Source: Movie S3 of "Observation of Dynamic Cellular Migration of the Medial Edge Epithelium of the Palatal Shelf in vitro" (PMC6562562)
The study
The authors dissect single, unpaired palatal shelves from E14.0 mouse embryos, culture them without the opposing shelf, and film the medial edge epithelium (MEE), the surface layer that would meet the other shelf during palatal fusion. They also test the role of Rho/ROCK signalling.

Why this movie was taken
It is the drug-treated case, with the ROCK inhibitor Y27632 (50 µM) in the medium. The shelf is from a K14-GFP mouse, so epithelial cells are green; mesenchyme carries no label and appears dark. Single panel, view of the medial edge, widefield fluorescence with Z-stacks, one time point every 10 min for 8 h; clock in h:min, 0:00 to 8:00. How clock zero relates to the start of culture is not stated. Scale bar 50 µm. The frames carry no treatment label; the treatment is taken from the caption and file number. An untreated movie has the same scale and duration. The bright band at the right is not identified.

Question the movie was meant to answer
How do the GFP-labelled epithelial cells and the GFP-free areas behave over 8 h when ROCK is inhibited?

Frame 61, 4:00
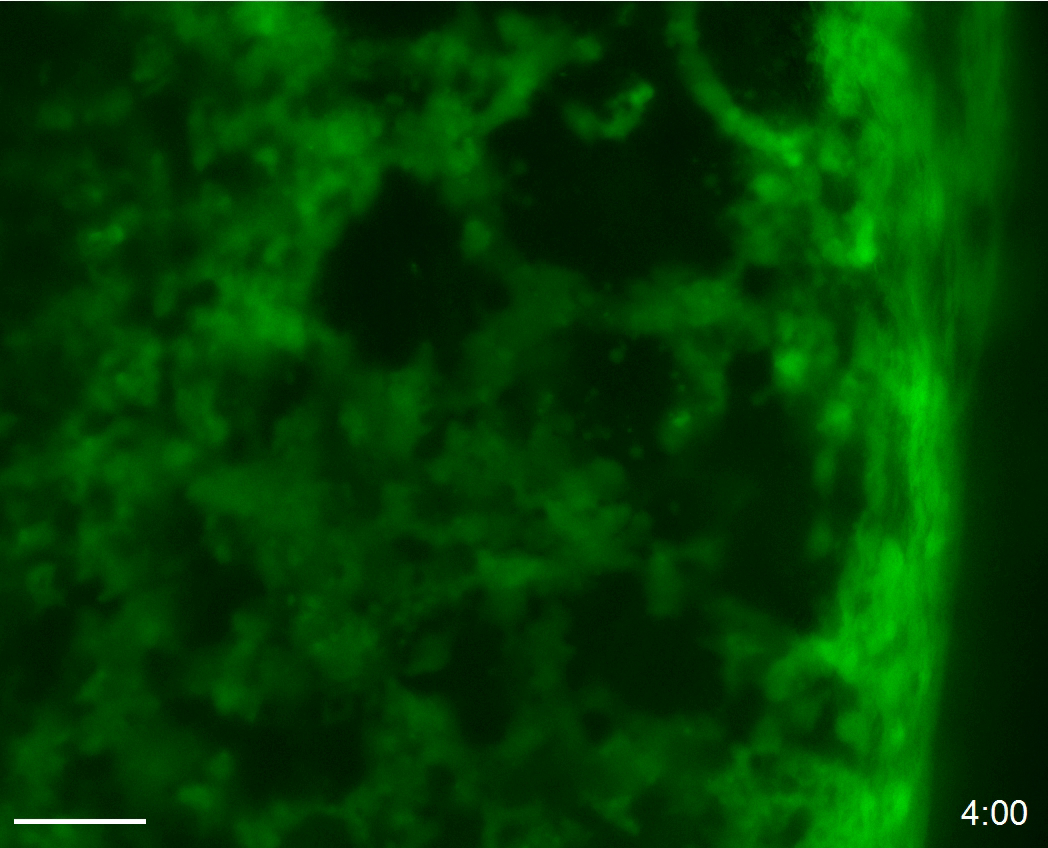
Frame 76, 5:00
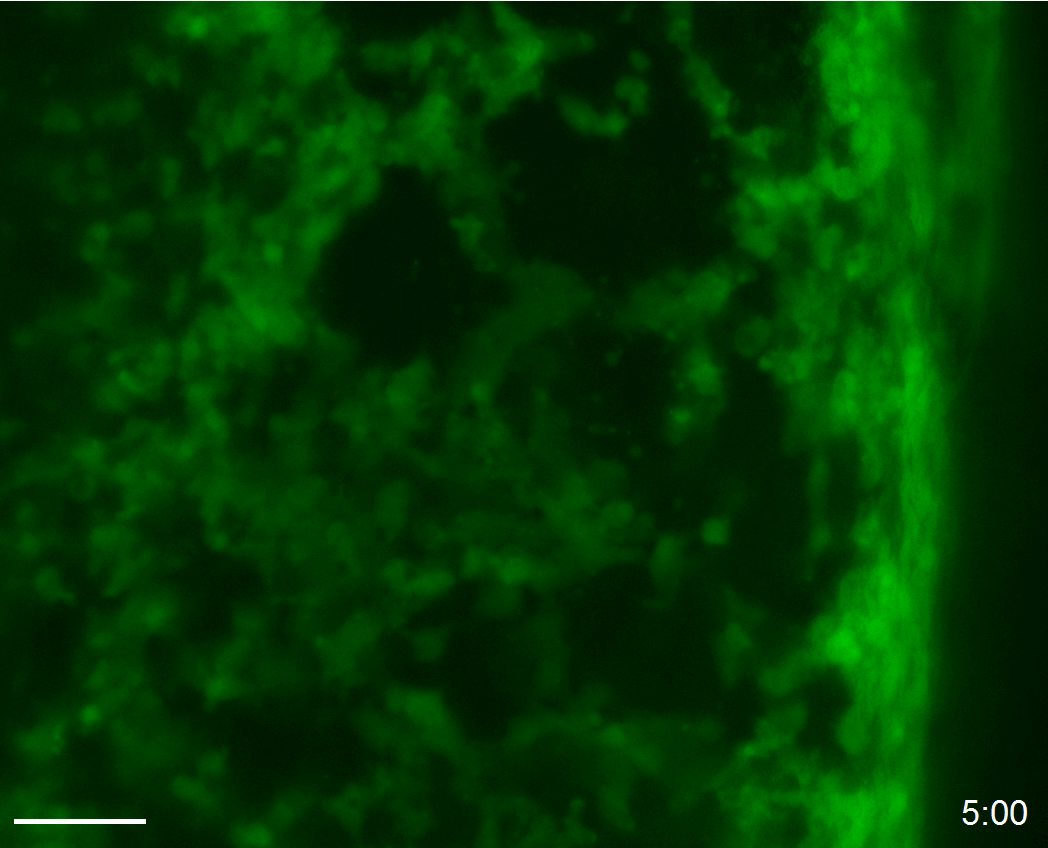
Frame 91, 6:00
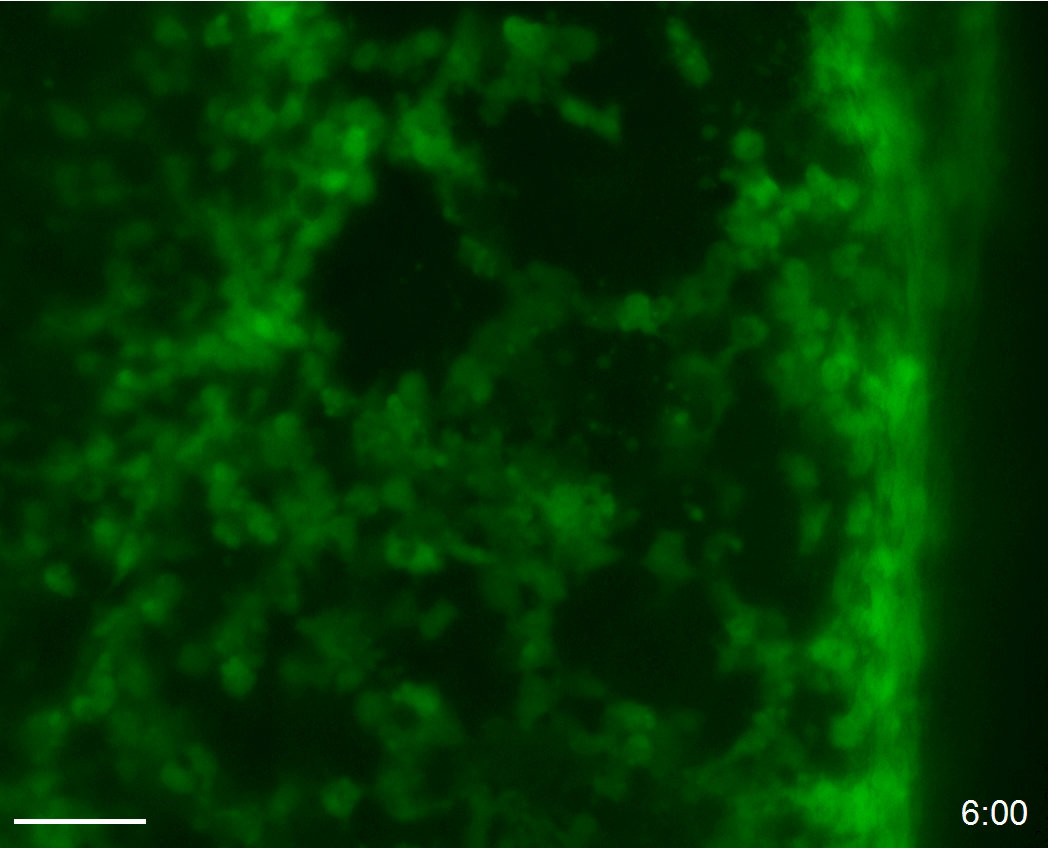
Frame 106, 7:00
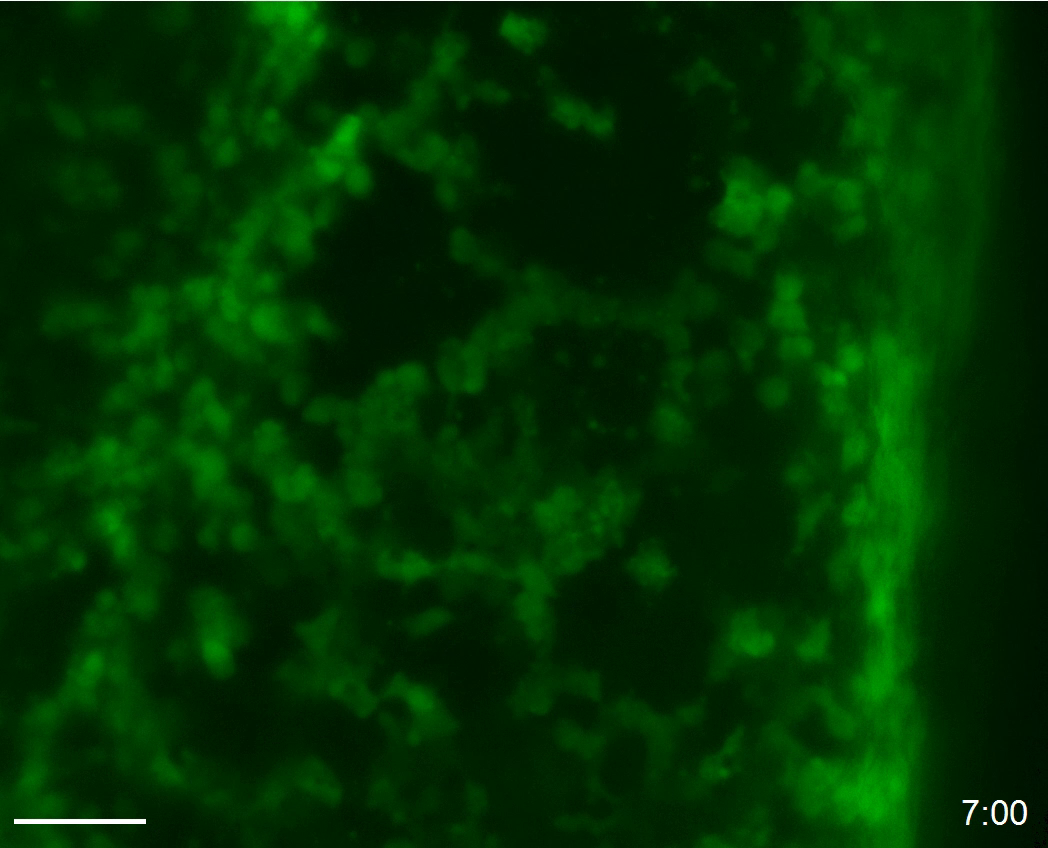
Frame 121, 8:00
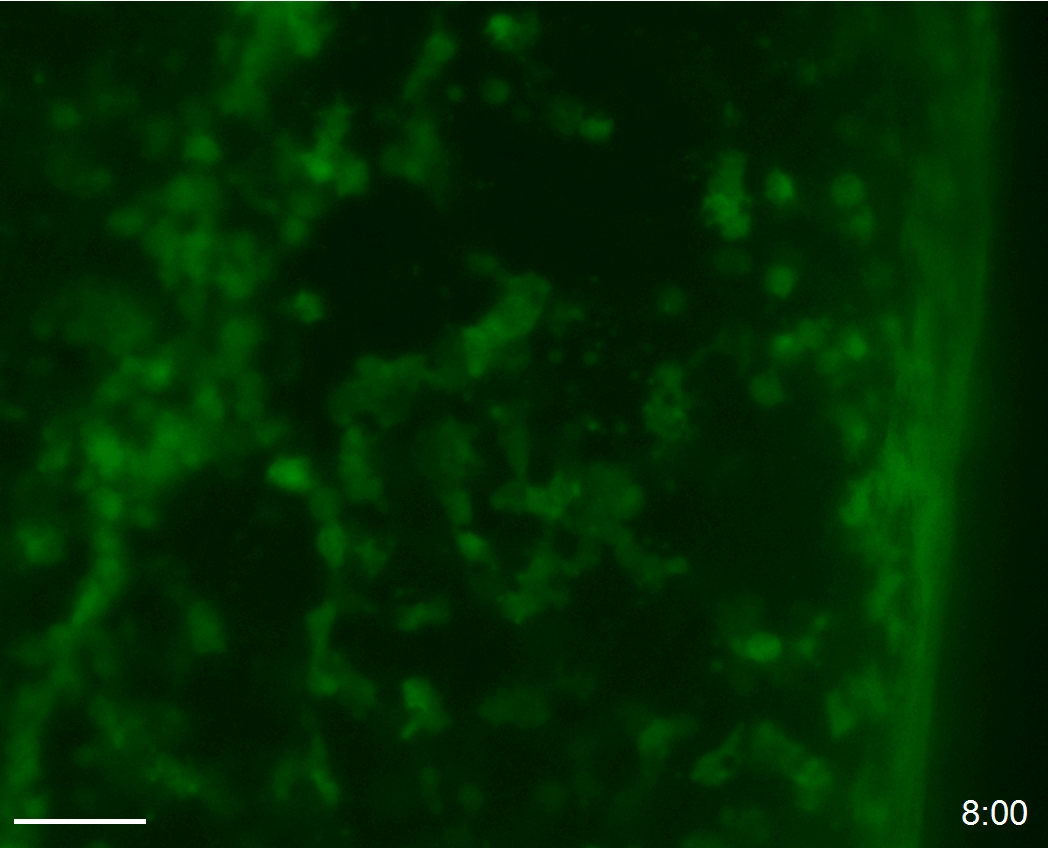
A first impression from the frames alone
Epithelium fragments and rounds without retreating as a sheet under ROCK inhibition. Seen: bridges bead and separate from about 4:30, gaps merge after 7:00, yet islands and single cells stay scattered across the cleared zone at 8:00. From the earlier notes: an untreated shelf rounds at a similar clock time but gathers its epithelium at both sides of one bare lane. Inference: loosening of contacts may be a separate step that does not need full ROCK activity, while hauling islands away does. Single shelves of each kind, possibly at different stages, cannot prove this.

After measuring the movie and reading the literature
Drug-treated palate epithelium crumbles in place
In one mouse palatal shelf filmed with a ROCK-blocking drug, the surface layer broke into rounded cells and clumps that stayed scattered instead of drawing back to the two sides as in one untreated shelf.

What cannot be tested comes first: there is one treated movie, with no wash-out, no myosin inhibitor and no marker of adhesion, death or ROCK activity. Cause and mechanism are therefore inference.

In untreated unpaired culture the medial edge epithelium loosens, rounds up and draws back to the oral and nasal sides, leaving a bare lane. The question is what remains of this when ROCK is inhibited.

The first reader's observation is there. Up to 4 h the treated epithelium is a porous, mostly connected net. Then cover falls from 0.48 to 0.31, islands increase at all three thresholds, and 8 of 10 gaps join one large gap. The largest piece shrinks clearly at two thresholds and little at the strictest. The bridge below the two largest gaps thins and parts at about 7:00-7:30. Fine contrast rises while specks in the gaps keep their width, so refocusing is not the cause.

The pieces hardly retreat. Between 4 and 6 h, 0 of 155 tracked features move outward by more than 10 um, against 59 of 133 in the untreated shelf. Between 6 and 8 h it is 10 of 138 against 46 of 136, so a weak spread does appear. At 8 h epithelium lies across the treated field, but is concentrated at both sides of the untreated lane.

Several results narrow the claim. The untreated shelf also fragments, with 7 of 10 gaps merged, reaches the same cover and leaves clumps in its lane. So scattered islands alone do not mark the drug; displacement and layout do. Net GFP also falls to 54% in the treated field, with the unidentified band losing most, against 94% untreated. Death, loss of label, bleaching or general decline may contribute.

The interpretation is partly supported. That ROCK inhibition weakens displacement is the paper's own conclusion, with exposed area from n=20, and was found earlier in paired shelves. That loosening is a separate step not needing full ROCK activity rests on one shelf. The nearest paper, on mice lacking myosin IIA in this epithelium, shows dispersal without clearing but with loss of junctional E-cadherin, so low contractility may itself break contacts. Blebbistatin prevented breakage into islands, which goes against it.

Fig 4M-Q appears to show this shelf from +12 to +20 h beside a control over the same hours. The paper says some cells remain; it does not say the sheet still breaks up. What is new is that description with counts, for one shelf. Matched replicates scored separately for breaks and net displacement, with E-cadherin, caspase and phospho-myosin staining and wash-out at about 4 h, would decide.

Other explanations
1. Drug-caused weakening of contacts instead of a preserved normal step. For: NMIIA mutants; treated epithelium already porous at 0 h and patchy in Fig 4E. Against: S2 breaks up at a similar clock time. About 0.35.
2. Late decline, death or loss of label in place. For: net GFP falls after 4 h, including the band; S2 much less. Against: outlines stay sharp; part of S2 also dims (left side 0.70). No marker. About 0.2 as main cause, likely contributory.
3. Region or stage mismatch of single shelves. For: S2 level and start time not stated. Against: Fig 4H-L is a control over the same +12 to +20 h, similar view, and opens a lane. About 0.15 for the displacement difference.
4. Bleaching, focus or drift: specks stay sharp, drift is small, but bleaching and the widefield projection are not excluded for the GFP fall. About 0.1 for fragmentation being only apparent.
Rivals overlap and need not sum to one.

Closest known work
Nearest: PMC9188751 (opened). Epithelial NMIIA loss disperses seam epithelium, cells move without order and are not cleared. Differs: genetic, fused seam, protrusive rather than rounded cells, E-cadherin loss read as an effect of the mutation.
PMC6562562 (source, opened): same shelf; failed displacement and leftover cells reported, continued dissociation shown in Fig 4Q but not stated.
PMC4388528 (opened): Y27632 (10 uM) blocks intercalation and oronasal displacement, some random movement stays; blebbistatin blocks breakage into islands, opposite to S3; Myh9 mutants keep small islands at E17.5. Paired shelves.
PMC8862740 (opened): same unpaired K14-GFP assay; pan-Ras inhibitor stops MEE migration and exposure and keeps E-cadherin; the passages read contain no ROCK test.
PMC7566916 (opened, word search only): no ROCK passage found.
Left as new: only the description and counts that, in one unpaired ROCK-inhibited shelf, break-up goes on while outward movement is weak.

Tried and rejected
Dense optical flow gave no output; replaced by block matching, which recovers the control retreat. First drift script failed on a keyword. Whole-field defocus as cause of rounding: rejected by speck widths. Island count alone as a treated-control difference: rejected, S2 also fragments. A single 'largest piece' figure: narrowed, it depends on threshold. 'No outward movement at all': narrowed, a small spread appears after 6 h (10 of 138). Net GFP loss as proof of cell death: rejected, the band dims more.

